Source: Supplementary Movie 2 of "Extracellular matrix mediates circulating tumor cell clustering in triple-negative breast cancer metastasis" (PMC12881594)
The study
The authors ask how circulating tumor cells from triple-negative breast cancers, which often lack the usual epithelial adhesion proteins such as E-cadherin, can hold together in clusters. They examine the extracellular matrix sugar hyaluronan and its cell surface receptor CD44, using cultured cells, mice and patient blood.

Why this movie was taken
It belongs to a set of live recordings of untreated LM2 cells (MDA-MB-231-LM2, a metastatic human triple-negative breast cancer line). Cells were freshly detached into a single-cell suspension, placed in a glass-bottom chamber and imaged straight away. This movie follows two neighboring cells. The single grayscale channel is anti-CD44 staining, which marks the cell surface, including its thin protrusions. The related figure shows single optical sections; the methods give stacks of 25 planes 0.4 µm apart, a 60x oil objective and one stack every 5 min. No clock or scale bar is visible in the frames seen, so the exact start time and scale are not known.

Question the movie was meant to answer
How do the shape, position and surface CD44 signal of two neighboring cells behave over time?

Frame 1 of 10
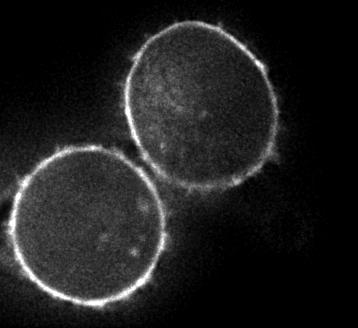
Two triple-negative breast cancer cells have just lost their attachments to the culture surface, and the movie asks how they behave as neighbours when they have little E-cadherin to bind them. Each carries CD44, a transmembrane receptor that grips hyaluronan outside the cell and, in other work, links through ERM proteins and ankyrin to cortical actin. Hyaluronan is a long polymer extruded by synthases at the plasma membrane, so one chain could in principle engage CD44 on both cells and tether them. CD44 on facing cells may also bind directly, a hyaluronan-independent aggregation reported for MDA-MB-231 cells (PMC9949249). Hyaluronan is not stained here, so either bridge has to be inferred.

At this point the cells are neighbours without an established junction. Both are rounded, as expected once focal adhesions are gone and cortical tension dominates, although the upper cell is slightly oval. CD44 encircles each cell in a nearly continuous rim, with short spikes that are probably microvilli or retraction remnants. Where the cells come closest, their rims remain two separate lines, neither flattened into a broad interface nor enriched in CD44. The lower cell's signal is actually strongest on its far side, part of which adjoins a hazy structure at the edge of the field, perhaps another cell. Faint internal spots are probably endocytosed or trafficking CD44. In a single optical section, thin contacts above or below this plane could be missed.

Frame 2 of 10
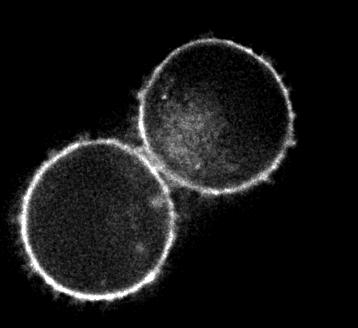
The two cells have moved from lying side by side to a first, narrow contact, apparently through surface protrusions rather than a flattened junction. Their centres have come closer by about 5% of a cell diameter, and the cleft that was mostly dark now holds a hazy band of CD44 signal between the two rims, while each cell keeps its curvature there. Short CD44-bearing microvilli from both surfaces are probably overlapping in the gap, where hyaluronan held by CD44 could tether them; membrane slanting through the optical section could give a similar haze. The band is fainter than the rims, so it does not yet show CD44 being recruited to the contact, and the lower cell remains brightest on its far side.

Meanwhile the upper cell has changed from oval to nearly circular, consistent with cortical actomyosin tension finishing its rounding after detachment. Its diffuse internal CD44 has swung about 50° around the cell, from its flank to face the neighbour, without moving nearer the cell centre. A change of angle alone suggests that the unattached cell has rolled or rotated, though a shifted focal plane or directed trafficking could contribute.

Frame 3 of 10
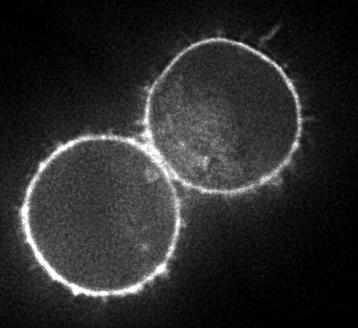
The cells have tightened their narrow contact, with the facing membranes and their short protrusions now packed into the cleft. What was a hazy strip between two rims is a brighter, almost continuous CD44 band, densest toward one end, while the rims still diverge at the other. The contact is not clearly longer and both cells stay rounded, so adhesion has not overcome cortical tension to spread a broad interface. Hyaluronan chains held by CD44 on both cells could be drawing the membranes together. Two membranes closer than the optical resolution would also add their signals, and the whole image is brighter, so CD44 recruitment is not established; the lower cell's far side remains strongly labelled.

The upper cell stays nearly circular and carries a longer, thin CD44-positive protrusion on its free side, so its surface activity is not confined to the contact. This could be a filopodium, a retraction fibre or a microtentacle, the tubulin-based protrusion that detached breast tumour cells extend and that aids their aggregation in other work (PMC4891134). The CD44 stain cannot tell an actin core from a microtubule one.

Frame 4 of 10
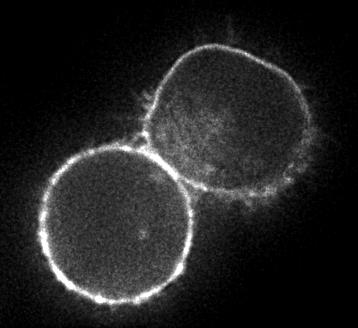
The pair now holds a closer contact, and the upper cell is breaking its round symmetry while its neighbour stays nearly spherical. Along the interface, the packed strip has resolved into one sharp CD44 line as bright as the lower cell's far rim. The facing membranes have therefore come closer than optical resolution; with their signals adding, this still does not require CD44 recruitment. The contact has barely lengthened. At one end, small CD44-positive protrusions form a loop across the cleft, the kind of structure where hyaluronan held by CD44 could tether the surfaces.

The upper cell has developed a shoulder and a flattened stretch on its free side, where its rim is thin and mostly smooth, while the adjacent edge has become broad, fuzzy and densely fringed. Uneven cortical actomyosin tension with local ruffling or microvillus growth would probably produce this, although a membrane tilted through the focal plane could exaggerate the fringe. The lower cell evidently does not share this remodelling, so contact alone does not explain it.

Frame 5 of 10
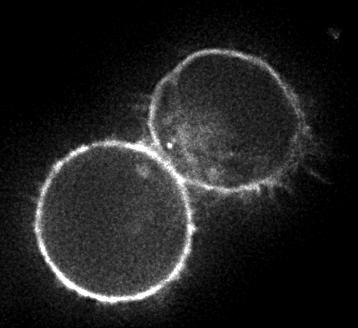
The pair keeps its narrow contact while the upper cell goes on remodelling its cortex. Its earlier flattened stretch has rounded out, and a smooth-edged bulge now stands out beside the contact, set off by a notch and a faint internal line. The bulge is broad, nearly half a cell diameter along its base, and shallow, and it opens into cytoplasm carrying the cell's internal CD44 haze. At the notch, the dark, probably nuclear region reaches the cortex. The swelling is therefore perhaps cytoplasm displaced beside the nucleus, or a membrane fold; a bleb, where pressure lifts weakly anchored membrane, remains possible, but blebs elsewhere expand within about 30 s and retract within about 2 min (PMC9016622), too fast to follow at this frame interval. On the side away from the bulge, the fuzzy fringe now shows distinct CD44-bearing spikes, one of them long, supporting true protrusions rather than only tilted membrane.

At the interface, the loop has given way to a hazy wedge, so such links are either short-lived or leave the plane. The CD44 line is softer and no longer, arguing against steady receptor build-up. Hyaluronan tethering remains possible without it. A bright internal spot appears in the upper cell near the contact, perhaps an endosome carrying CD44, but one frame cannot show where it came from. The lower cell stays round.

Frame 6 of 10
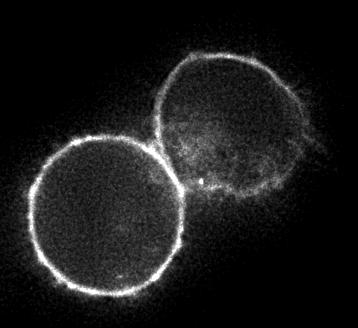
The two cells now press together along a slightly longer, straighter contact, the first sign that adhesion is beginning to work against cortical tension. The lower cell's facing side, curved until now, has flattened a little, and the CD44 line there is sharp again. It is still no brighter than might be expected from two superimposed membranes, and the far rim stays strong, so tethering through hyaluronan would not need receptor build-up here.

The upper cell has lost its bulge, leaving a smooth flank that runs into the contact. That reversal fits a bleb pulled back by a rebuilt actomyosin cortex, although a fold leaving the plane remains possible. Its lower margin is now fainter, wavy and indented beside the contact, with fewer distinct spikes, probably from cortical remodelling or membrane tilting out of focus. A bright spot now lies at that margin, farther from the contact; if it is the same endosome, it has not been delivered to the interface.

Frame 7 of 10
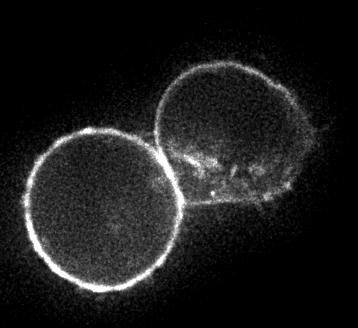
The upper cell is now spreading against its neighbour, its cortex pulled into a shape anchored at the contact. Its wavy, indented lower margin has become a thin, straight edge that meets the lower cell farther along its flank, so the interface has lengthened modestly from that end. A straight edge ending at the junction suggests membrane and cortical actin under tension, held by adhesion there, although a different plane through a tilted cell could also straighten it. The lower cell stays almost spherical, so the upper cell is doing most of the deforming.

CD44 along the interface is continuous but does not exceed the lower cell's far rim, still giving no clear sign of recruitment. Inside the upper cell, bright streaks and patches now lie between a dark, probably nuclear region and the straight margin, one reaching toward the contact. They may be endosomes carrying internalised CD44, or infolded surface membrane; their direction of travel is unknown. The small bright spot remains near the margin, with no sign of delivery to the contact.

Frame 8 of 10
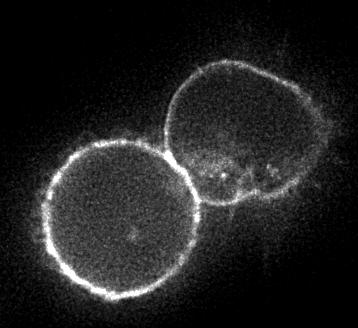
The cells stay attached while the upper cell's cortex relaxes from last note's taut shape, so that spreading was not a steady advance. Its straight lower margin has become a smooth, rounded lobe beside the contact, separated by an indentation from the rest of the cell. A renewed bleb-like bulge, or uneven actomyosin tension, would probably produce this; a shifted optical plane could contribute. The interface is no longer than before, perhaps slightly shorter. The pair has shifted together with little change in spacing, compatible with tethering, although shared drift would look the same.

The lower cell remains round, but its CD44 rim has become patchier, with a faint fringe on its free side, suggesting microvillus remodelling or a tilted membrane. CD44 is bright at one end of the contact, yet similar patches occur on the free rim, so selective recruitment remains unproven. In the upper cell, the internal streaks have given way to haze and puncta, probably endosomes, without evident delivery to the interface.

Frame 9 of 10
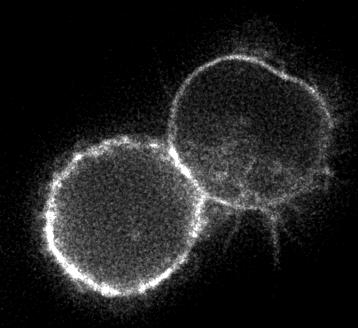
The pair keeps its contact while tension appears to be shared more evenly across it. The lower cell's facing membrane, which bowed into its neighbour, is now nearly straight and meets the upper cell's margin at a sharp corner. Adhesion holding that edge against cortical pull would produce this, although a different plane could contribute. The interface is no longer than before, so the cells are reshaping the contact without spreading it.

The upper cell has again lost its lobe, repeating the earlier bulge-and-recovery pattern, and a shallow dent with a new shoulder marks its opposite flank. From its lower margin extend two thin CD44-bearing protrusions. The longer one, only a faint streak in the previous frame, now arises from a drawn-out base, so it has lasted at least one interval and has strengthened or come into focus. A finer fringe radiates from the cell's far side. These are probably filopodia, retraction fibres or microtentacles, and neither of the two distinct ones reaches the neighbour in this plane.

The lower cell's rim is more broken and fuzzy, probably from microvilli or tilted membrane. CD44 is bright along part of the interface but weakens toward one end and matches free-rim patches, so stable contact still does not require visible receptor enrichment.

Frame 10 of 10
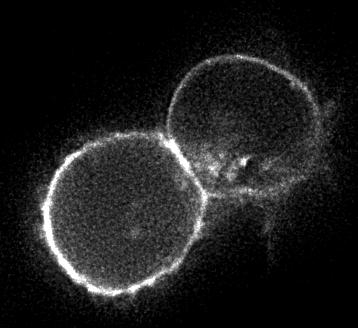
The pair ends the movie still attached, along a slightly longer, straight interface that reaches farther around both cells' upper flanks. Adhesion is therefore holding, and gaining a little, against cortical tension. The lower cell is being reshaped too: its facing side stays flat and its flank beyond the contact has straightened, giving it a slightly drawn-out, less circular outline. The upper cell has lost its dent and shoulder, and its lower margin is again flattened into a line running from the junction, as in frame 7; this suggests recurring tension anchored there, or a changed plane through the cell.

CD44 is strong along much of the contact and exceeds the adjoining free rims. Its summed signal across the contact is about what the two adjoining membranes would give together, and only matches the lower cell's far rim, so this measurement gives no sign of enrichment. The brightest parts are clipped in the display, so some enrichment could be hidden. The lower cell's rim is smoother again, so its patchiness was transient.

Bright CD44 puncta now cluster in the upper cell near the contact, beside a dark, vacuole-like space. They are probably endosomes, but neither their origin nor delivery to the contact is shown. The long protrusion persists in the same place, though dimmer. Hyaluronan tethering fits this persistent contact but remains untested here.

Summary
Two triple-negative cancer cells turn a gap into a lasting contact. CD44 covers both surfaces and their protrusions; in principle, hyaluronan bound by CD44 on both cells, or direct CD44–CD44 binding (PMC9949249), could tether them, while cortical actomyosin tension resists spreading. If frames are consecutive 5-min stacks, the sequence spans about 45 min. The cells start rounded, with separate rims (frame 1, 0 min). Hazy CD44 signal, probably overlapping microvilli, bridges the cleft at 5 min and becomes a packed strip at 10 min, then one sharp line at 15 min. The contact softens at 20 min, then lengthens unevenly from 25 min. The upper cell meanwhile bulges, recovers, flattens and bulges again, whereas the lower cell stays nearly round until its contact side flattens. By 40–45 min their interface has straightened, and it ends roughly 1.4–1.5 times as long as the first sharp line, still under half a cell diameter. Adhesion therefore gains slowly without overcoming cortical tension. Hyaluronan was not imaged, so its role remains an inference.

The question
The movie answers the descriptive question partly. Position and shape are fairly clear: neighbours separated in this plane (frame 1) come into contact (frames 2–4) and remain attached through frame 10. The upper cell deforms repeatedly (frames 4–10), while the lower cell mainly flattens at the contact (frames 9–10). CD44 is continuous around the cells and present at the interface, but enrichment is not shown: even in frame 10 the contact signal is about the sum of the two adjoining rims, although its brightest parts are clipped. In the study's multi-cell movie, one contact starts far brighter than most free rims, so stronger accumulation can occur. The display appears rescaled frame by frame, so absolute CD44 changes cannot be read. One pair without hyaluronan staining or perturbation cannot establish what causes adhesion.

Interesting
First, the upper cell's free CD44 rim is dimmer than its neighbour's from the start, about 0.6 of it, and falls to roughly 0.4–0.5 from frame 4, while its internal patches stand out most in frames 7 and 10. Equal bleaching of both cells would not change this ratio; antibody-induced endocytosis, protease shedding or a tilted focal plane could. Confidence is low to moderate. Quantify whole stacks, use monovalent Fab or tagged CD44, and inhibit endocytosis or ADAM10/MMP14.

Second, the lower cell stays convex toward the upper one in frames 4–8, before the interface straightens. The upper cell may have a softer cortex or lower pressure, fitting its repeated bulges. The shape difference is clear; the mechanical cause is uncertain, and blebs would cycle faster than the frame interval. Image faster, measure tension by micropipette aspiration or atomic force microscopy, image actin and myosin, and inhibit ROCK.

Third, the upper cell's internal CD44 swings about 50° to face the contact between frames 1 and 2, and stays within about 35° of it, opposite a dark, probably nuclear region. Rotation of the loose cell as it is captured is the simplest reading, but contact-oriented trafficking or chance could also explain it. Confidence is low. Label nucleus, Golgi and Rab11 in many pairs, including non-touching neighbours.

